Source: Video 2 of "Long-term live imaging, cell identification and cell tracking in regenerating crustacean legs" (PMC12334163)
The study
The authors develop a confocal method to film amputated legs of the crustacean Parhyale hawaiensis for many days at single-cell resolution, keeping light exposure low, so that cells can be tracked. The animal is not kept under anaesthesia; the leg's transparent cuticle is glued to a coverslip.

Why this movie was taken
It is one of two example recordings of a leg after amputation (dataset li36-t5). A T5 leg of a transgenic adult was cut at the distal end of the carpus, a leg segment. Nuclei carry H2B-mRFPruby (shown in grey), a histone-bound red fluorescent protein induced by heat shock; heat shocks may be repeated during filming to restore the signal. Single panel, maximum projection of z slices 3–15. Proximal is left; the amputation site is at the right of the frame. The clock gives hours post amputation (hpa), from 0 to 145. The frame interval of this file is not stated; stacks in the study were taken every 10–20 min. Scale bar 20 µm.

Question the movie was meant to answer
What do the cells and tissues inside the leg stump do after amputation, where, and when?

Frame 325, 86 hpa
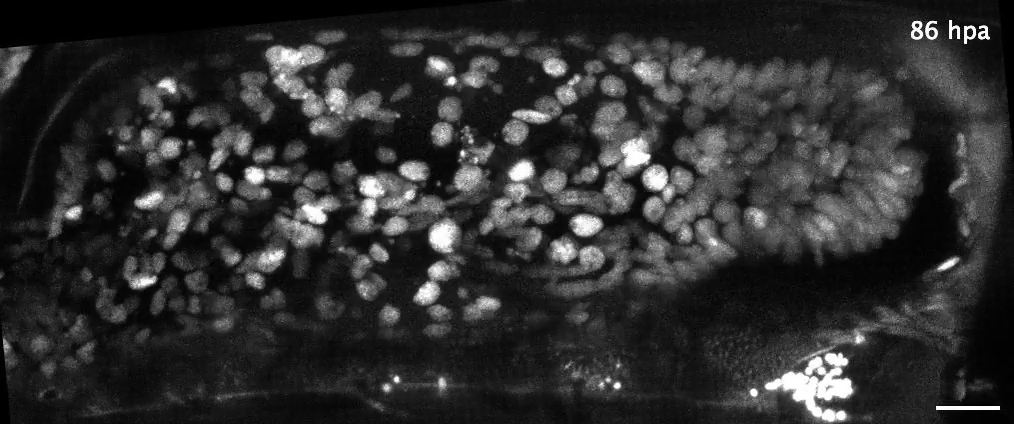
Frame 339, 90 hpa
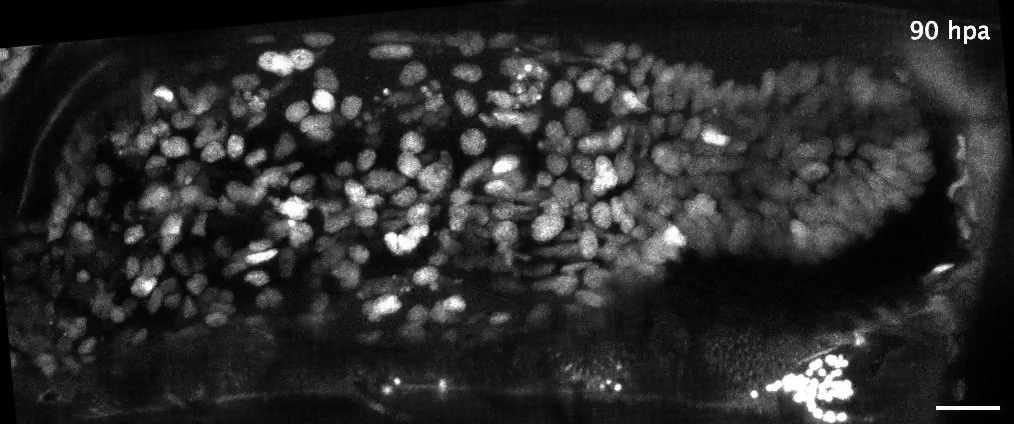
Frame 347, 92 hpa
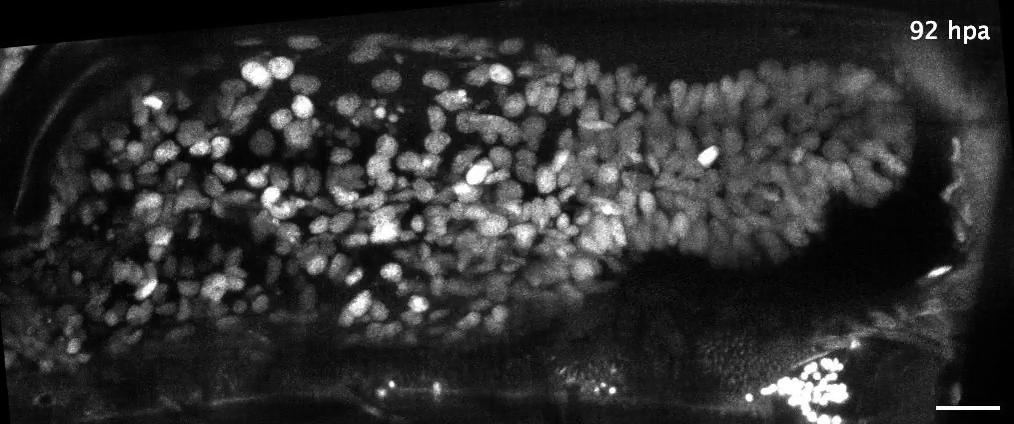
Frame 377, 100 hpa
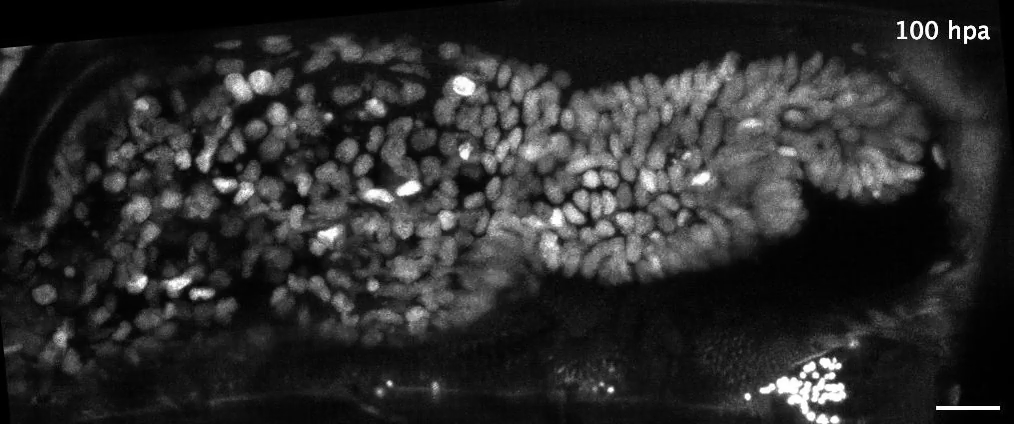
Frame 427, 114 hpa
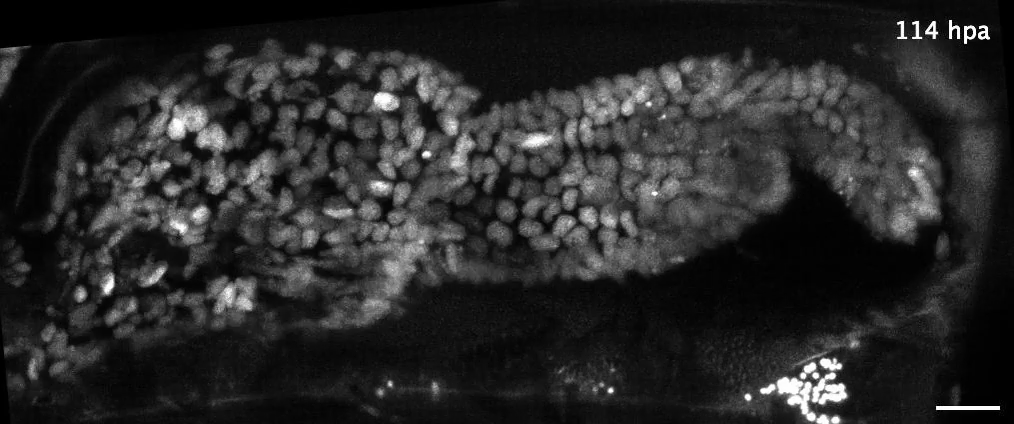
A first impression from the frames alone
The distal cleft forms before the tip meets the old cuticle, and the claw bends only later. Frames: the lower step appears by about 91 hpa, when a clear gap still separates the tip from the scab, and it is a sharp cleft by 98-100 hpa. The tip approaches the distal end of the old cuticle at about 108-112 hpa, and the lobe then swings from pointing distally to pointing nearly at right angles to the leg. Inference: the fold is probably made by the epithelium itself, whereas the later bending could be confinement and buckling inside a rigid case. These two causes of claw shape can be separated in time.

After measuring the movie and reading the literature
New leg joint notches before the claw folds
In both filmed regrowing crustacean legs the notch that marks the new claw joint appears before the tip reaches the closed end of the old shell (by 12-18 hours in one leg, about 4-8 in the other), but the claw also starts to fold before that contact, so the films do not show that the shell causes the fold.

The decisive tests cannot be run here: there is no depth information on contact and no leg with its shell opened. The one timing test that could be run went partly against the idea that the shell bends the claw.

A Parhyale leg cut through the carpus rebuilds its end inside the old shell. The reader saw that a notch near the tip forms before the tip reaches the shell's closed end, and that the claw bends only later, perhaps by buckling.

Notch before contact is seen in two of two movies. In Video 2 the ventral step passes 10 µm at 89-91 hours while distal nuclei lie 7-10 µm from the scab. Contact falls between 102 and 109 hours depending on threshold and on where the scab edge is drawn, a lead of about 12-18 hours. In Video 1 the notch appears at 56-58 hours and the gap closes at 62-64. Its gap was only about 4 µm, and nuclei do not mark cell surfaces, so hidden contact is possible.

"Bends only later" fails in both. In Video 2 the lobe's lower edge turns from about -8 to +12 degrees before 107 hours. In the image frame, turning slows to 0.7 degrees per hour and then rises to 3.2 around contact, with a breakpoint at 106.5 hours in nine of nine settings. But measured against the propodus, turning is 3.5 degrees per hour both at 94-100 hours, well before contact, and at 107-114. In Video 1 the lobe passes 20 degrees at 60 hours, before contact. At the reader's last frame the angle is about 26 degrees; a near right angle comes hours later.

My reading is that the notch is the propodus-dactylus joint and that the bend has a built-in ventral start. Whether the closed end adds to it is untested; a wholly programmed bend is nearly as likely. The intact leg also carries a bent claw, and pulsation from 105 hours, reported by the authors, overlaps the later swing.

Most of this is in print. The source paper dates this joint to 91 hours in this movie. Alwes and colleagues wrote in 2016 that the regenerating leg folds to fit the available space. Fly legs use confinement in making the joint folds themselves, so an early notch is not proof of freedom from compression. What is left is a measured order of notch, first flexion and contact in two legs. Gap and angle in three dimensions across the 22 recordings would test whether contact time predicts bending; opening the shell would test cause.

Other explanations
R1. Wholly programmed bend, contact incidental (about 38%). For: flexion precedes contact in 2 of 2 movies; early flexion as fast as late relative to the propodus; the intact leg is drawn with a ventrally bent dactylus. Against: pause at 100-107 hpa and speed-up near contact in Video 2.

R2. Confinement alone bends the lobe (about 4%). For: coincidence in time in 1 of 2 movies. Against: turning before contact in 2 of 2; dorsal shoulder recedes.

R3. Pulsation or internal pressure drives the swing (about 10%). The paper dates pulsation in this leg to 105-145 hpa with a 6-7 h period; a pause then a swing near 106 hpa could be part of that. Not separated here.

R4. Projection or registration artefact (about 3%). Disturbances at 92 and 94 hpa are real, but the cleft starts earlier and the swing is 14 h later with a stable cuticle.

R5. Earlier contact in unseen z planes, or by unlabelled cell apices or haemocytes. Not excluded in either movie; it would shorten the lead and could rescue confinement, especially in Video 1.

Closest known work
Nearest: PMC5079749 (Alwes 2016, same species; opened). It says regenerating limbs grow in limited space set by the unyielding exoskeleton, that proximal tissue retracts, and that the leg "becomes folded to accommodate the elongating proximo-distal axis into the available space". Same: the confinement-folding idea. Left as new: only the measured order of cleft, flexion and contact in two legs.

PMC12334163 (source; opened): dates the propodus-dactylus boundary; no angle or gap in what I read or viewed.

PMC11058088 (Drosophila leg folds; opened): patterned position plus compression from proliferation and matrix confinement make joint folds. Differs in system; warns that a cleft without scab contact is not proof of no compression.

PMC5929908 (Parhyale embryonic limb; opened): the propodus-dactylus subdivision also forms in the embryo. No bend result in the passages read.

PMC6095628 (Dysfusion, Rho1, apical constriction; search result only).

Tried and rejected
- Neck-to-tip angle and convex-hull cleft depth: landmark jumped to the carpus-propodus notch; replaced by ventral edge slope and ventral step.
- Shoulder gap: flips between 0 and 6 µm; qualitative use only.
- Video 1 angle after about 62 hpa and Video 2 values after about 137 hpa: segmentation unreliable, ignored.
- A fixed 18 h lead, and "contact makes turning several-fold faster": both in my first draft, narrowed after the sensitivity test.
- Propodus tilt as the cause of the late swing: axis steady near -13 deg from 100 to 121 hpa, rejected for the late phase; it does contribute to the early relative flexion.
- First script failed on a missing module.
- Could not be run: z-resolved contact, opened-cuticle legs, different cut positions.

